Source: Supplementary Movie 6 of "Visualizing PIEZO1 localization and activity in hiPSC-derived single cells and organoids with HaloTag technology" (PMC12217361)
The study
The authors use CRISPR to fuse a HaloTag to both endogenous copies of PIEZO1, a mechanically activated, calcium-permeable channel, in human induced pluripotent stem cells (WTC-11), then differentiate these and image the channel with HaloTag dyes.

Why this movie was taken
To view the calcium-sensitive dye across live endothelial cells. JF646-BAPTA binds HaloTag on the cytosolic end of PIEZO1 and is brighter when it binds calcium (greyscale). Three panels: left, PIEZO1-HaloTag, untreated (Basal); middle, PIEZO1-HaloTag Knockout, the control lacking the tagged channel; right, PIEZO1-HaloTag with 2 µM Yoda1, a chemical agonist of PIEZO1. TIRF microscopy, which images a thin layer next to the glass; bath with 3 mM calcium. The movie legend gives 100 frames per second (the main text cites 200); printed clock 0.00 to 9.92 s. Scale bar 10 µm. The white lines drawn on the panels are not explained in the legend.

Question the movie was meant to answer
How does the JF646-BAPTA signal look over space and time in each of the three conditions, and does it differ between them?

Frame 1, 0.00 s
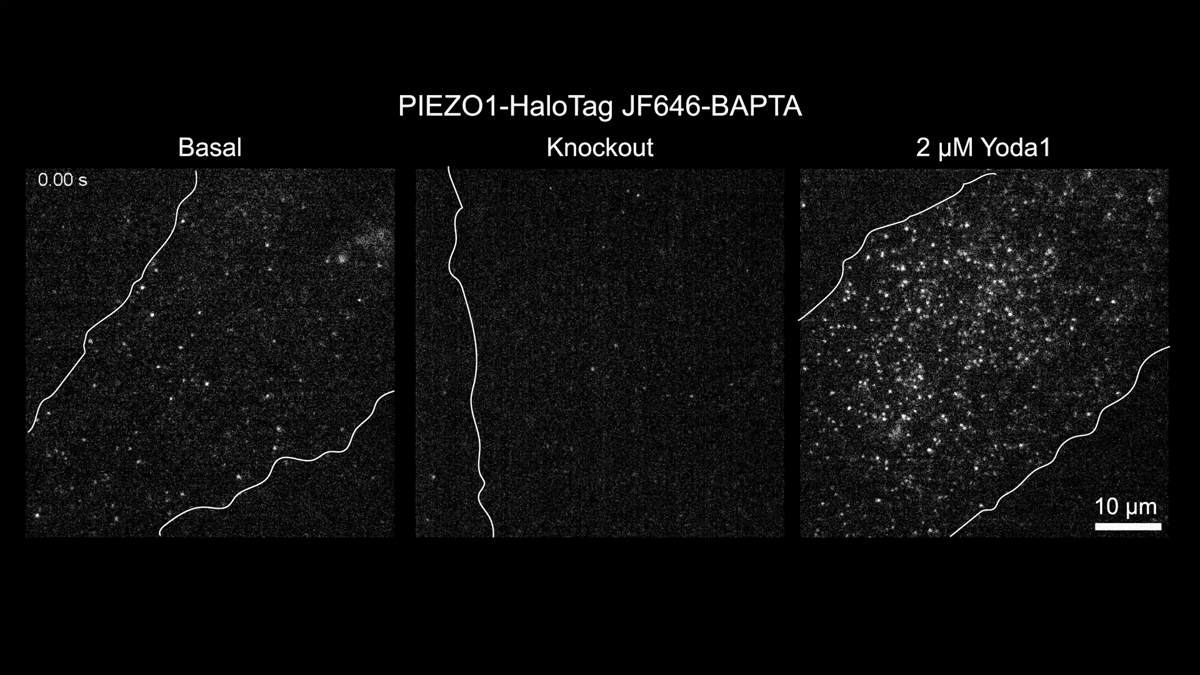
PIEZO1 is a trimeric channel in the endothelial plasma membrane that opens when membrane tension rises, letting calcium flow down its steep gradient into the cytosol. In vessels, this entry helps endothelial cells sense blood flow. Here each subunit carries a HaloTag at its cytosolic end, so JF646-BAPTA sits near the pore and should brighten in the concentrated calcium just inside an open channel. Yoda1 favours the open state, making the channel easier to activate, and the knockout shows what signal remains without tagged PIEZO1.

At the start, the untreated cell shows scattered bright puncta across its basal membrane. A minority of channels may see high calcium at rest, perhaps opened by the cell's own traction forces, which are known to drive PIEZO1 calcium flickers in other adherent cells (PMC6685976). The Yoda1-treated cell already has far more puncta, densest over its central region, so the agonist has probably acted before recording began. The knockout has only a few spots, likely unbound dye or background, although some are as bright as untreated puncta; it is their scarcity that implies most puncta elsewhere depend on tagged PIEZO1. The drawn lines mark cell edges in the untreated and Yoda1 panels, since puncta are scarce or absent beyond them.

One frame cannot separate gating from steady brightness. This dye is already partly lit at resting calcium (about half its maximum on another channel, PMC13192893), so a lit punctum need not be an open channel. Higher bulk calcium, or more channels in that particular cell, could also contribute to the Yoda1 difference.

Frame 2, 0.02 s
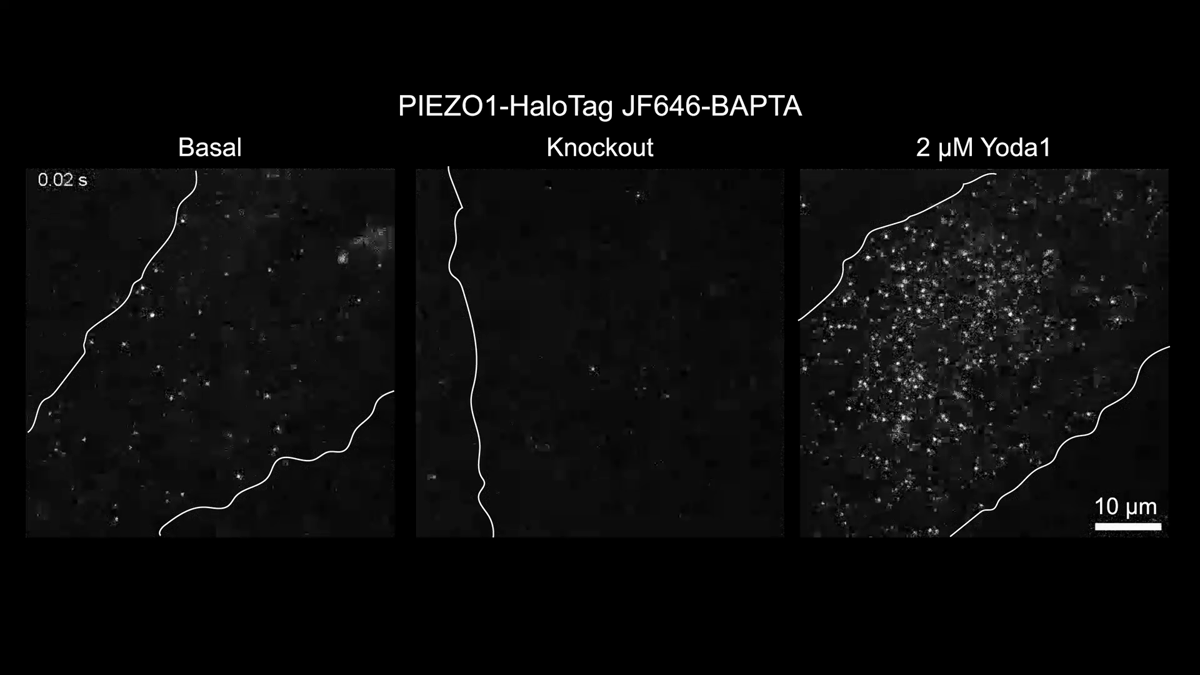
The channels show no clear change over these 20 ms. In both the untreated and Yoda1-treated cells, most of the bright puncta stay in the same places, and the Yoda1-treated cell keeps its dense central population. PIEZO1 diffuses slowly enough in other cells that a channel would move well under a tenth of a micrometre in this time, so staying put does not show that the channels are anchored.

Persistent brightness fits channels whose BAPTA stays calcium-bound across both frames, either because the pore remains open (PIEZO1 openings often last tens of milliseconds, and Yoda1 prolongs them) or because resting calcium keeps the dye partly bright. Two frames cannot separate these. The dimmer puncta and background haze fade in all three panels, knockout included, through video compression, so this is not evidence of channels closing. A few knockout spots also persist, so steadiness alone does not identify PIEZO1; the difference in puncta number remains the stronger evidence.

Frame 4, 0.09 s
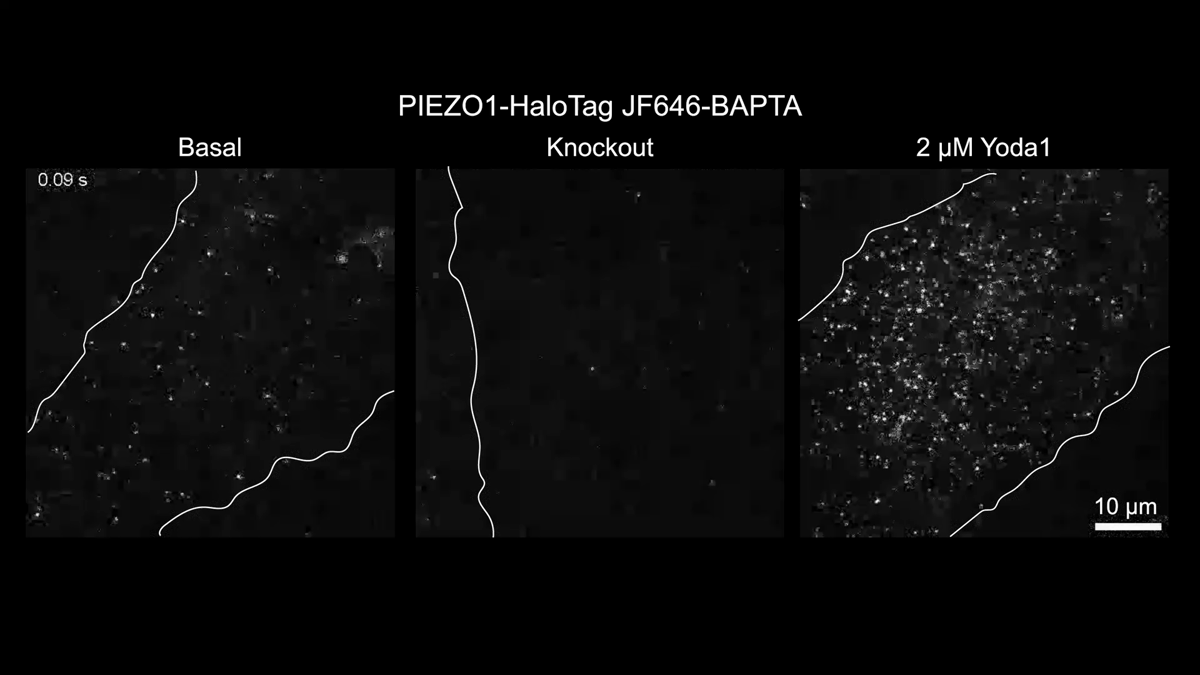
PIEZO1 signal begins to turn over at individual sites, while each cell's overall level holds. In the untreated cell, several puncta along one edge and near the opposite margin persist for the whole 70 ms, one bright punctum near the first edge fades, and another appears by 0.05 s and remains. The Yoda1-treated cell keeps its dense central field even though many puncta within it dim or brighten, as expected if channels open and close independently while the average number open stays roughly constant.

Channel diffusion would cover only about a tenth of a micrometre in this time, so movement alone is unlikely to explain puncta appearing or vanishing. BAPTA-type sensors release calcium within milliseconds to tens of milliseconds, so gating is plausible. Dye blinking or focus could look similar, however, and compression makes the faintest changes unreliable. The knockout retains a few steady spots and shows brief faint ones, so a single flicker cannot be assigned to PIEZO1.

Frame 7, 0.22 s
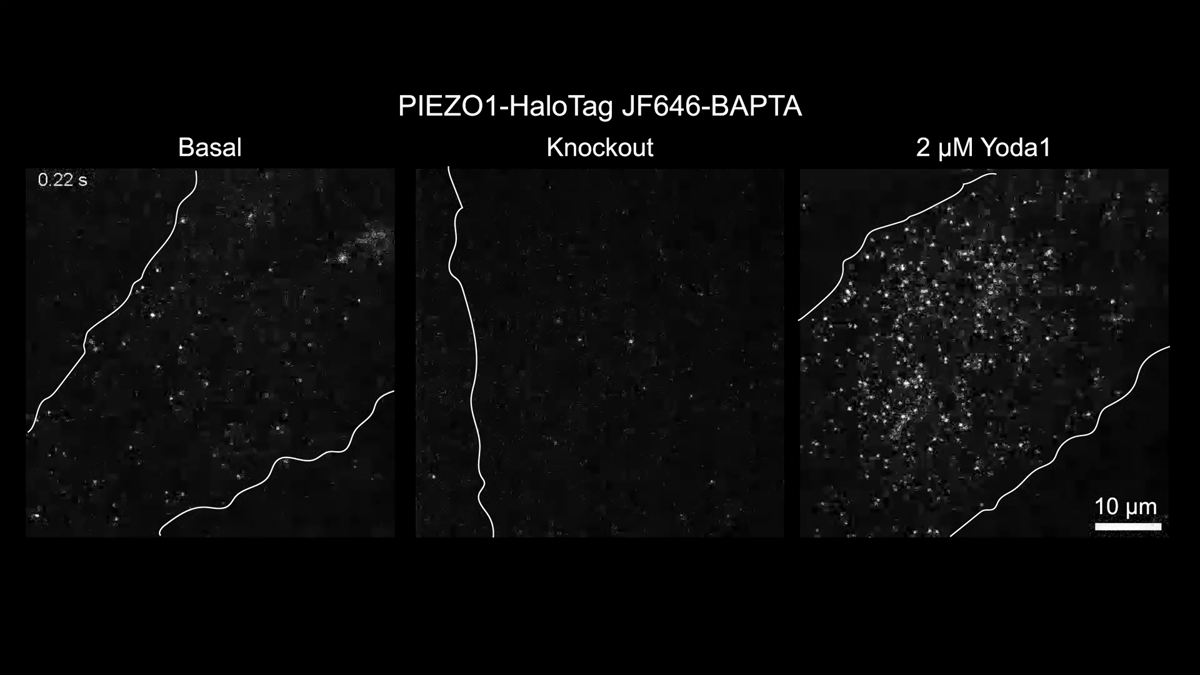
PIEZO1 activity looks like a steady state maintained by turnover. The Yoda1-treated cell keeps its dense central field and sparser margins, while individual puncta inside it brighten, dim and are replaced. Its broad pattern therefore outlasts many single signals, as expected if the agonist holds a roughly constant fraction of channels active. More channels or a closer membrane in that region could also set the pattern.

In the untreated cell, a few puncta near its edges stay bright throughout these 130 ms. That is long for a single opening of rapidly inactivating PIEZO1, though endothelial channels can inactivate slowly. Repeated openings, clustered channels or dye held bright by resting calcium would also fit.

The knockout remains sparse, but one spot persists to 0.19 s and then fades, while a neighbour appears by 0.19 s and remains. Nonspecific dye can therefore switch on this timescale too, so turnover alone is not evidence of gating.

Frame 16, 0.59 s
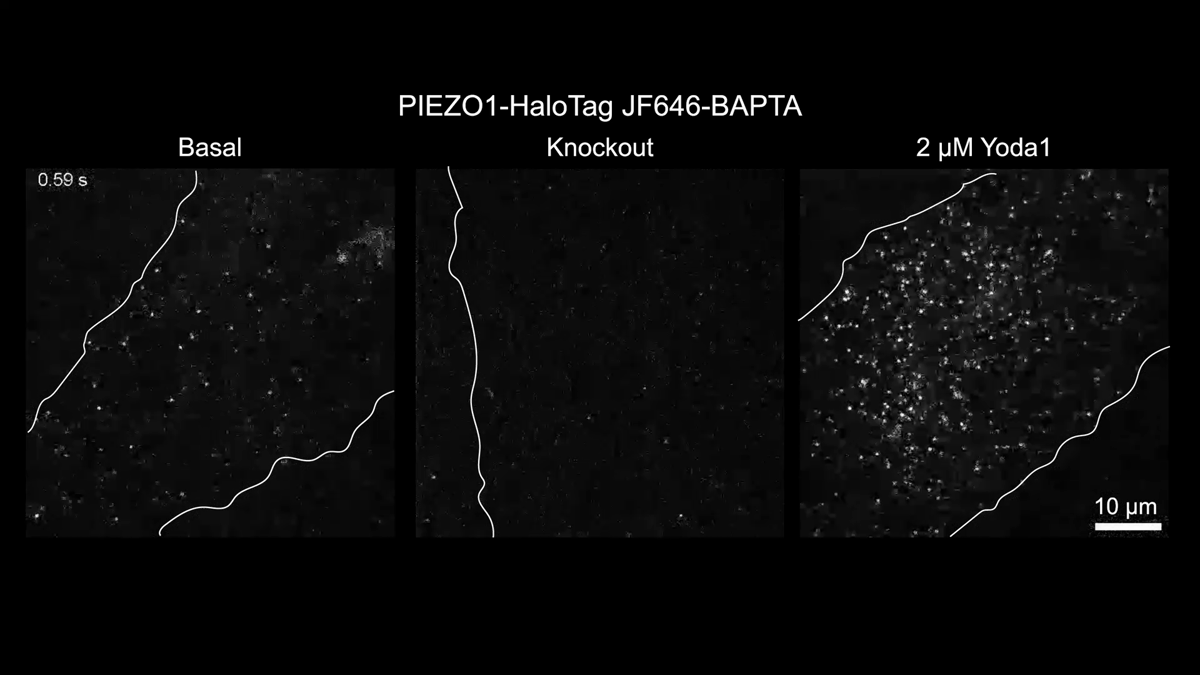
PIEZO1 signal in the Yoda1-treated cell keeps its pattern over another 370 ms, at a slightly lower level. The dense central field and the sparser side of the cell stay in place while many individual puncta within the field change brightness. Puncta number falls by about a tenth, more than it varies between frames, but the haze thins in the untreated and knockout panels too. Dye bleaching or compression therefore explains it better than loss of the agonist's effect, and nothing suggests that activity is still building up.

In the untreated cell, several puncta near one edge persist throughout. At typical membrane diffusion rates a channel would move only a few tenths of a micrometre, so persistence could mean slow or confined channels, with repeated openings or resting calcium keeping the dye bright. A diffuse patch near the opposite side also persists. It is not a punctum, and is probably intracellular dye, autofluorescence or crowded channels.

In the knockout, one spot lasts until 0.39 s and is gone by 0.49 s; another switches on at about 0.39 s and off by 0.55 s, each time within a frame. Other knockout spots stay lit throughout. Background can thus mimic both events lasting about 100 ms and lasting puncta, but remains rare.

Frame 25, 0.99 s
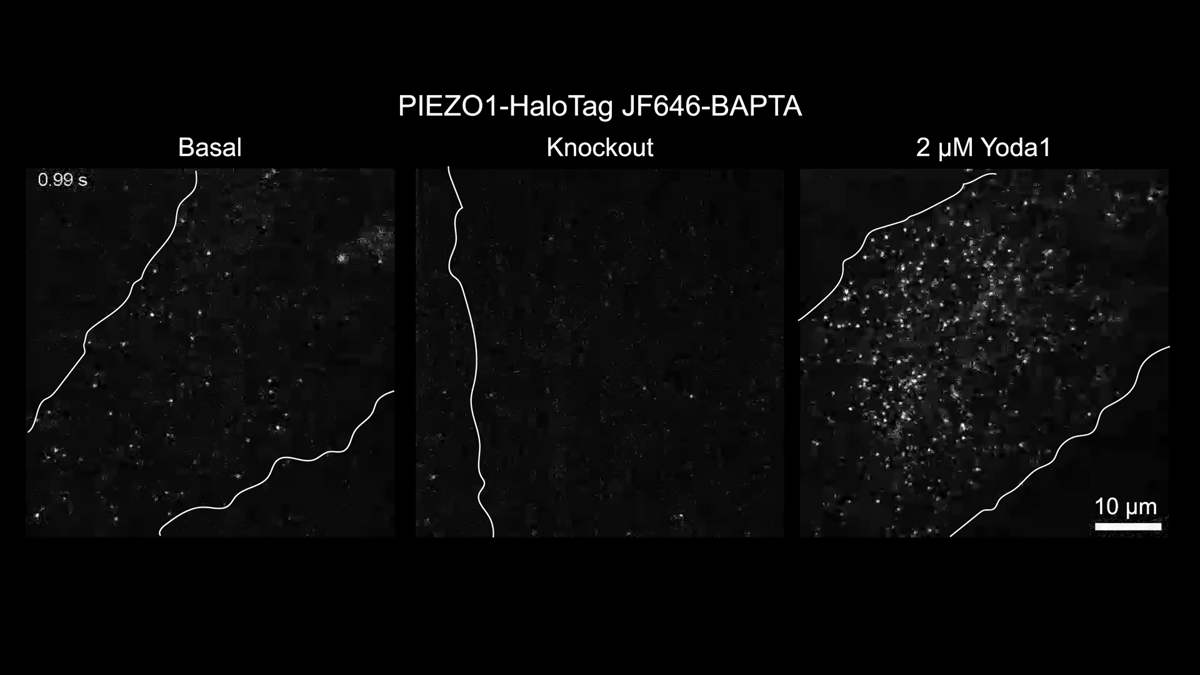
PIEZO1 activity in the Yoda1-treated cell continues, and local structure now shows within the dense field. Two compact groups of signal, one grainy and one made of bright, closely spaced spots, keep their places for these 400 ms while their brightness fluctuates and many surrounding puncta come and go. Several channels close together, switching independently, could sustain a group that outlasts its members' individual signals. Membrane lying closer to the glass or dye on an underlying organelle could also do this, so these need not be true PIEZO1 clusters.

The untreated cell keeps sparse activity, with some puncta along one edge lasting throughout. Its diffuse patch persists with a compact bright spot at its margin, which looks steadier than the patch and may be a separate source.

In the knockout, a few fixed spots stay lit across most of the interval, so background can also be lasting. It remains far sparser than the Yoda1 signal. The agonist's effect shows no abrupt decay by about 1 s; the slow thinning since the start appears in all three panels, so it is more likely dye loss than channels shutting.

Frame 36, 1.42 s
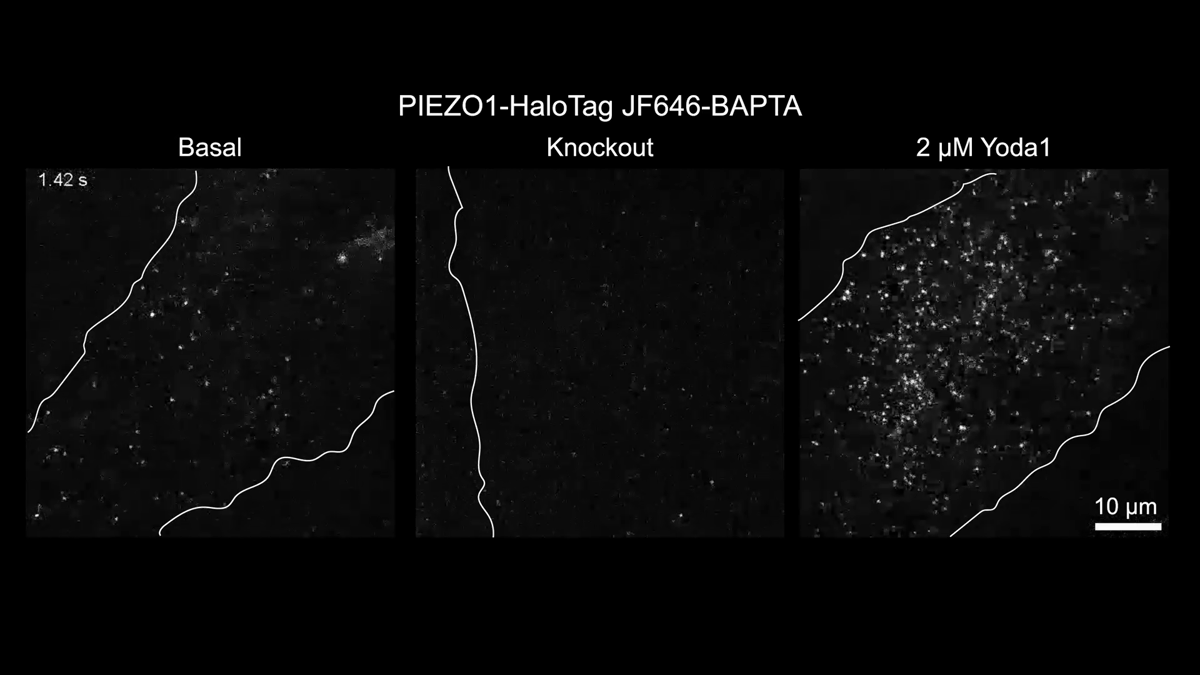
PIEZO1 activity in the Yoda1-treated cell stays distributed and sustained. No front of brightening crosses the cell, and its regions do not rise together; a front raising signal by a fifth or more should have stood out, so a strong travelling calcium wave is not driving the signal over these 430 ms. Scattered, unsynchronised switching fits channels sensing mainly calcium at their own pores, though it would also fit dyes blinking independently. The compact groups keep their places; one looks fuller at the end, but it fluctuates by as much between frames. At that field's lower margin a bright site persists, as does a cluster by the cell edge.

The untreated cell holds a long-lived punctum near its edge. At about 1.1 s a neighbour deeper in switches on within a few frames and stays bright, so basal activity also renews without a rise in overall number. This could be a channel opening, a dye leaving a dark state, or a channel arriving from nearby.

In the knockout, several fixed spots stay lit for over a second, so a long-lived site alone is not diagnostic of PIEZO1.

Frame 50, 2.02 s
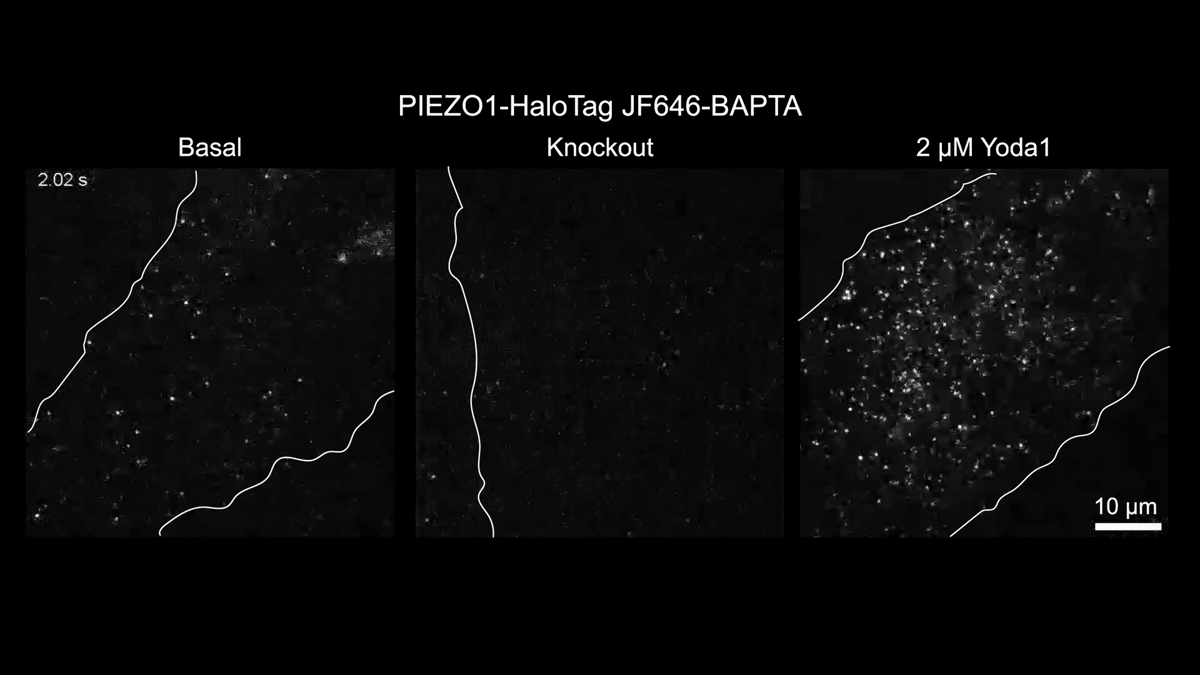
PIEZO1 in the Yoda1-treated cell remains broadly active, and the difference between stable regions and changing individual puncta is clearer. The cluster beside the cell edge lasts all 600 ms, its spots brightening and dimming without the group dispersing, while many puncta in the central field appear and disappear. Several channels held close together, perhaps at an adhesion or a confined membrane patch, could keep that cluster lit, but a stable dye-bearing structure could too. The two central groups also keep their places, the lower one no thinner than its usual fluctuation.

The untreated cell still has sparse puncta. Near its edge, the long-lived punctum stays bright apart from one dark dip of a single frame near 1.9 s, and the neighbour that switched on at 1.1 s stays lit, with no general rise in activity.

In the knockout, a spot as bright as the brightest PIEZO1 puncta switches on at about 1.65 s and off by 1.82 s, at the same place as the 100-ms event near 0.5 s. A fixed dye without tagged PIEZO1 can therefore turn on and off repeatedly, in single steps. JF646-BAPTA is known to blink, with bright and dark periods from about a tenth of a second to over a second (PMC13192893), so neither brightness nor flicker identifies a channel opening.

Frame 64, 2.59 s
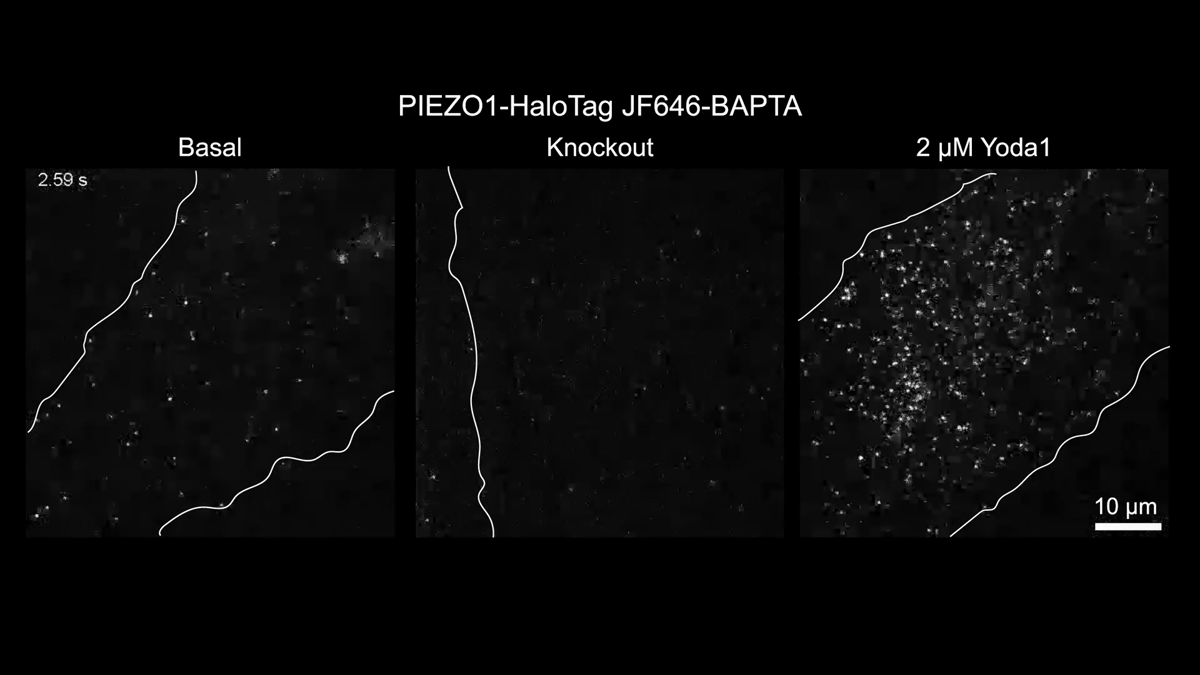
PIEZO1 activity in the Yoda1-treated cell holds its pattern for another 570 ms. The lower central group looks faint at 2.52 s and fuller at 2.59 s, but it holds about the same number of puncta; mainly the haze between them changes, probably through compression, so this is not channels closing and recovering. Overexpressed PIEZO1 usually inactivates within tens of milliseconds and Yoda1 slows this, but native endothelial PIEZO1 shows little inactivation (PMC7539531). Sustained activity therefore does not by itself require the agonist, and the untreated cell's activity lasts as well.

Outside the dense field, a few isolated puncta toward the far edge stay in place throughout, as does the cluster by the near edge. Their lifetimes contrast with the rapid turnover around them, so the puncta probably mix briefly lit channels with repeatedly opening, confined or constantly calcium-bound ones.

The untreated cell remains sparse, with some puncta near its edge persisting, and the knockout shows only a few spots, some of them fixed. Neither approaches the Yoda1 level.

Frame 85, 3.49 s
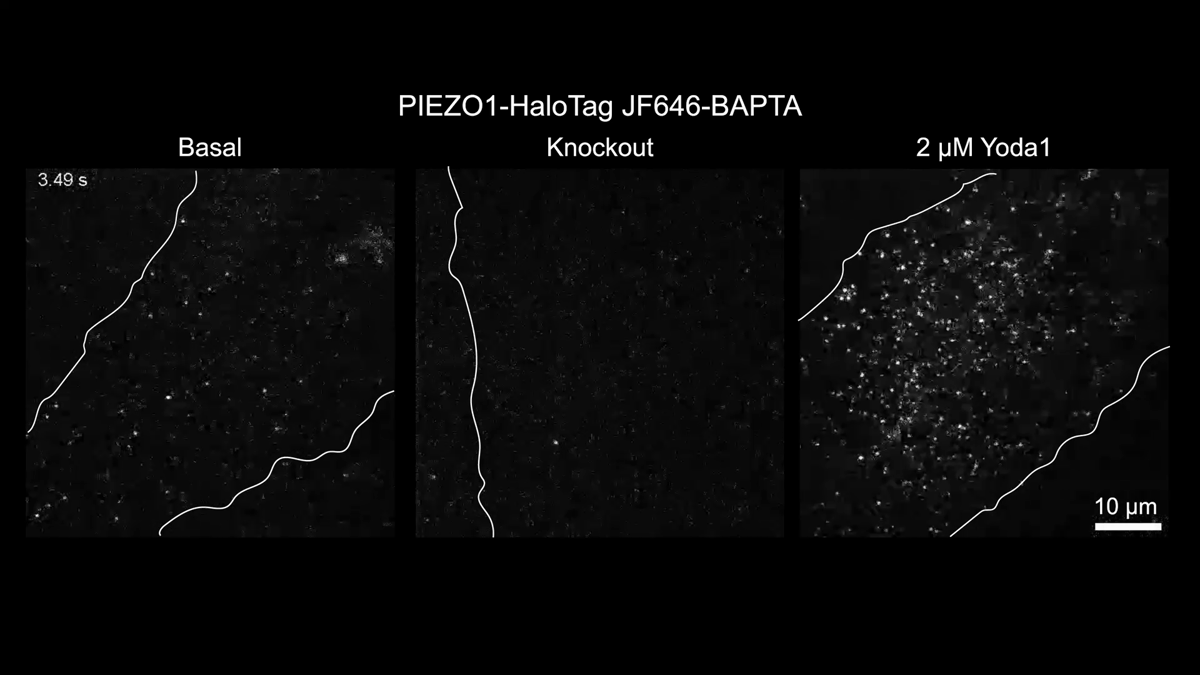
PIEZO1 in the Yoda1-treated cell stays broadly active for another 900 ms. The lower central group varies by only a few puncta around 3.05, 3.32 and 3.49 s, with no lasting loss, so its low points are not inactivation. The cluster beside the cell edge keeps its few spots close together, as it has for about 2.5 s. At diffusion rates measured in other cells, free channels would typically move the better part of a micrometre in that time, so these are probably confined, perhaps by adhesions or cytoskeleton, unless they are dye on a fixed structure.

In the untreated cell, a bright punctum near a corner of the cell holds steady until about 3.45 s and then drops within one frame to well under half its brightness. Another deeper in the cell persists. Losing one or two of up to three dyes to bleaching or blinking would give such a step, but so could closure of the channel, because all its dyes would fall to their dimmer resting level.

The knockout stays nearly empty. A bright spot flashes at 3.49 s where shorter flashes occurred earlier, and one fixed spot beyond the drawn line remains lit.

